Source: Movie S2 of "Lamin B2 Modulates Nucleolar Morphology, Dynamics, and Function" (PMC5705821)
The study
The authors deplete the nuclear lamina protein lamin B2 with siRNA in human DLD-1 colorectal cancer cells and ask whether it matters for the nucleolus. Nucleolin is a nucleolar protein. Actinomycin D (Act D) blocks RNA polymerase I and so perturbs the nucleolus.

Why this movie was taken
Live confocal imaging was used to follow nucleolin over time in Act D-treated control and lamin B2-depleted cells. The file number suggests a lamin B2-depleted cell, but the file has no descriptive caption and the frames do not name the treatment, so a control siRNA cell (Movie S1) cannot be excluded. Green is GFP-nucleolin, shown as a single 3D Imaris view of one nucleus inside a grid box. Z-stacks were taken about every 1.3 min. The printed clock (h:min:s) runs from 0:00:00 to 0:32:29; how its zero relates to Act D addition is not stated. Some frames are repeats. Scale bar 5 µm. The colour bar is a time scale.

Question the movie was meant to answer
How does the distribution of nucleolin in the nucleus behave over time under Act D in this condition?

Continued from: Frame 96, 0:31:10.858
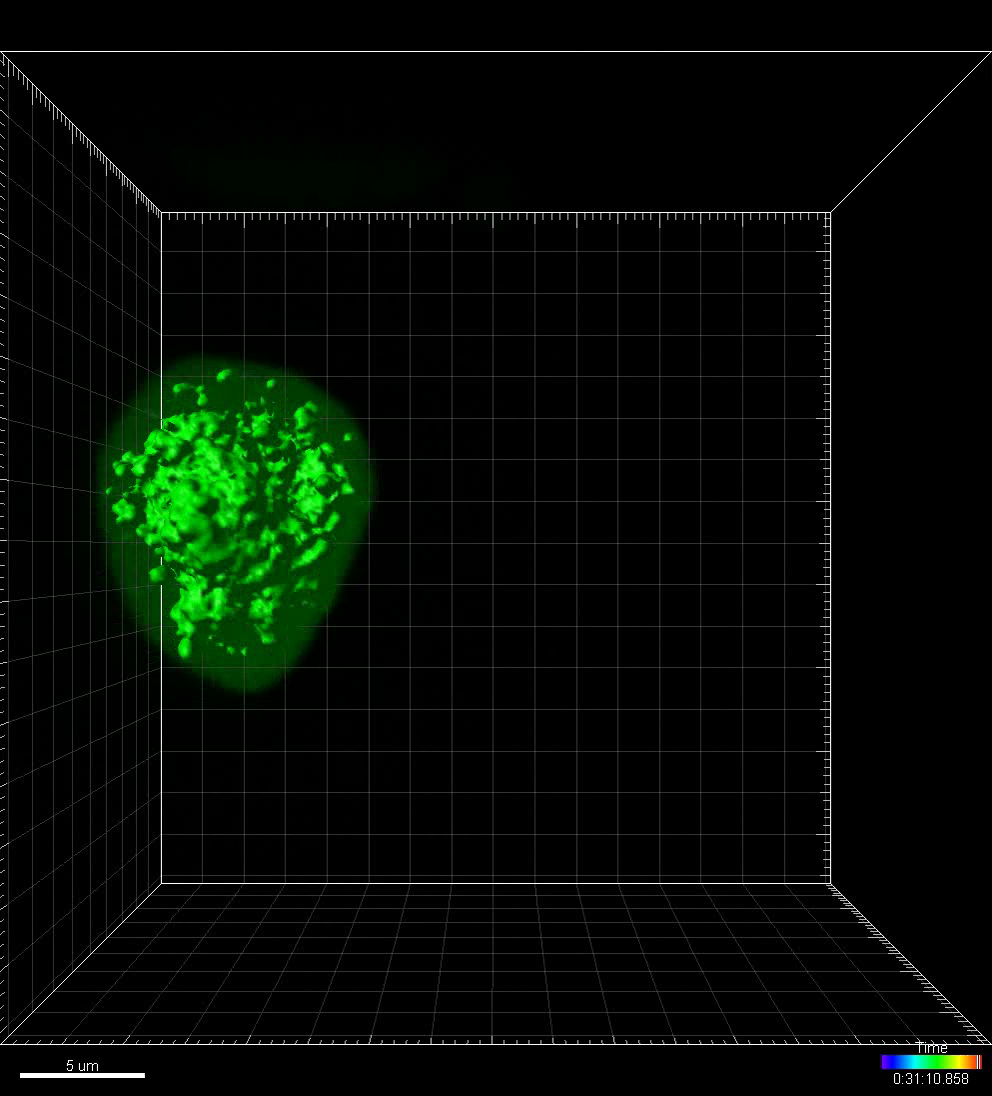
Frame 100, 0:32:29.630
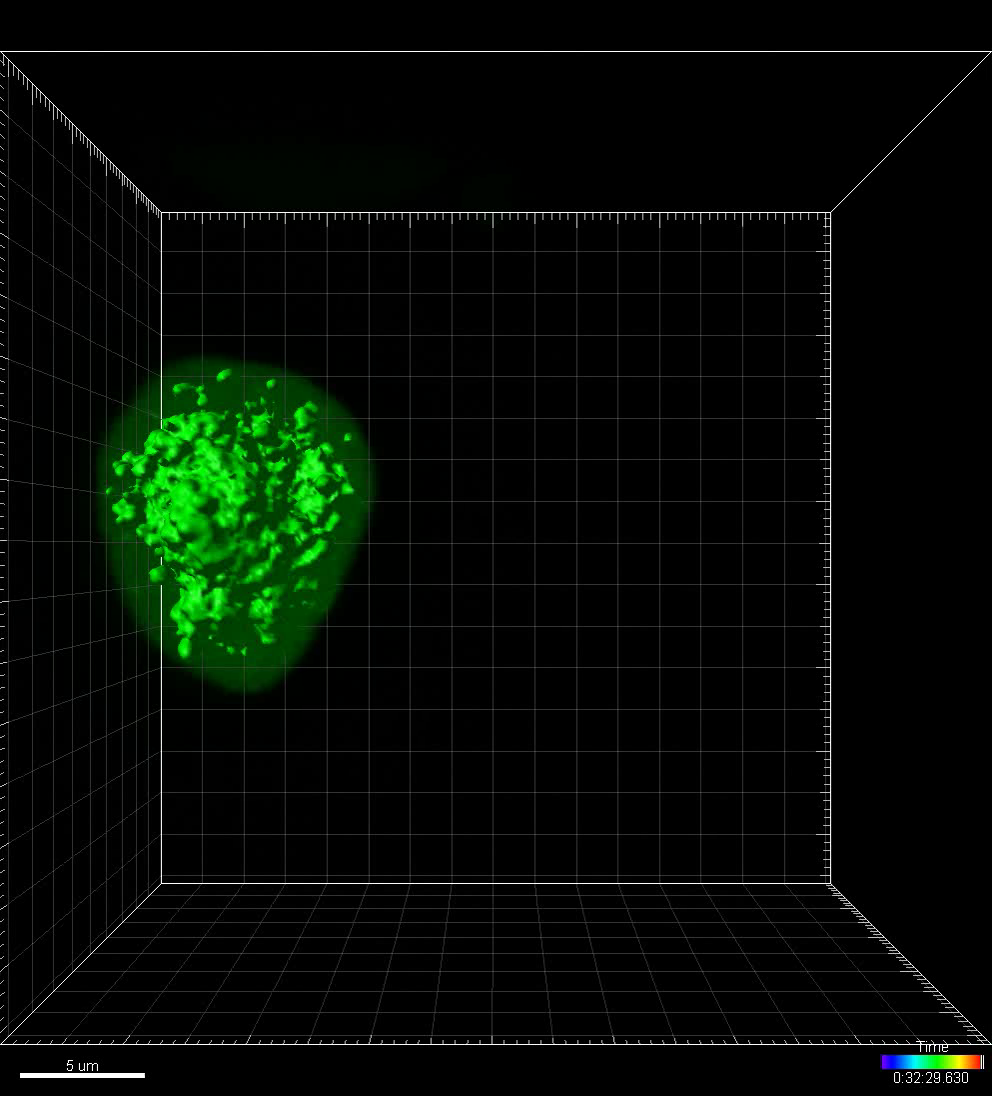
Nucleolin shows no new redistribution in the last 79 seconds: the pitted large mass, the looser cluster, the lower clump and even the smallest dots stay exactly as they were, as does the nuclear outline. As in earlier holds, this is most likely one stack shown repeatedly, so it does not mean that the nucleus has stopped deforming. It also leaves the large mass's late, less elongated form untested, because no later state shows whether it would last or reverse.

Over the 32 minutes, nucleolin stayed in many irregular bodies around one persistent large mass, carried by a deforming nucleus. The bodies kept covering about 33–41% of the nuclear outline with no net loss. Bodies can be lost on this timescale: in an uncaptioned companion movie from the same study, the covered fraction falls from about 26% to 14% in its first 31 minutes as small fragments vanish around three compact nucleoli. That rendering's nucleoplasm does not brighten either, so the persistence of the bodies is better evidence against bulk release here than the faint pool is. Persistent scattering could reflect an altered response after lamin B2 loss, but Act D alone produces nucleolin speckles in DLD-1 cells (PMC6165600); known treatments, drug timing and unthresholded intensities would be needed to tell.

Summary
The nucleolus is a membraneless condensate built around ribosomal genes, where polymerase I makes pre-rRNA. Nucleolin binds that RNA and exchanges with the nucleoplasm. In other work, Act D segregates nucleoli and relocates nucleolin (PMC3819286); in DLD-1 cells with no stated lamin depletion it leaves GFP-nucleolin speckles in the nucleoplasm (PMC6165600).

Here nucleolin starts in a faint nucleoplasmic pool, one large pitted mass, a looser cluster and many fragments (0:00). Pieces join and separate locally: outer satellites join the large mass by 15:45, part by 17:04, link into an arc by 23:38 and separate again by 24:57. The core of the large mass is less elongated by 31:10 but covers about as much area, and no later distinct state tests whether that lasts.

Meanwhile the nucleus drifts and its outline changes, from an oval about 15 µm long (0:00) to nearly round, about 12 µm (18:03), then to about 10.5 by 14 µm across its original axis (26:35), with partial reversal by 31:10. Its projected area grows by about 15% by 23:38. The bodies travel with it, probably held by chromatin. The movie holds 21 distinct states; exact holds, including the last 79 seconds, are most likely repeated stacks.

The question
Partly. In this nucleus nucleolin remains in many irregular bodies around one persistent large mass, which remodel locally and often reversibly. The bodies cover about 33–41% of the nuclear outline throughout, with no net loss and no sustained whole-nucleolus compaction. In an uncaptioned companion movie of this study, by contrast, the covered fraction falls from about 26% to 14% in 31 minutes as fragments vanish around three compact nucleoli; in another, scattered bodies persist for an hour, as here. The nucleoplasm does not brighten here, but it does not brighten where fragments vanish either, so a modest release could escape this rendering. Fragmentation is already present at 0:00, so the movie does not show its onset.

It cannot say whether Act D, lamin B2 loss or surface thresholding causes the scatter: the treatments are unconfirmed in all three movies, drug timing is unknown, and each main nucleus is a single example.

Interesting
1. The nucleus lengthens across its original axis until 26:35, then partly reverses, and its projected area grows. Shifting cytoskeletal load on a soft nucleus, with flattening, could do this. The outline change is clear; deformation rather than tilt or movement in depth is moderately likely, and a lamin role is a guess. Measure 3D shape and volume with an envelope marker, with and without actin or microtubule inhibitors and lamin B2 rescue.

2. Bodies move unevenly: between 21:59 and 26:35 the upper dots shift 1.2–1.5 µm but the lower clump's tip about 0.3 µm. Chromatin may transmit envelope strain to nucleolin bodies. I am moderately sure, since tilt could contribute. Track bodies in 3D alongside labelled chromatin and envelope.

3. The large mass persists while satellites join and part. It could be a core anchored by ribosomal genes with exchanging fragments; confidence is low, because thresholding and viewing angle could mimic this. Use raw intensities, label ribosomal DNA and a polymerase I subunit, and photobleach core and satellites separately.

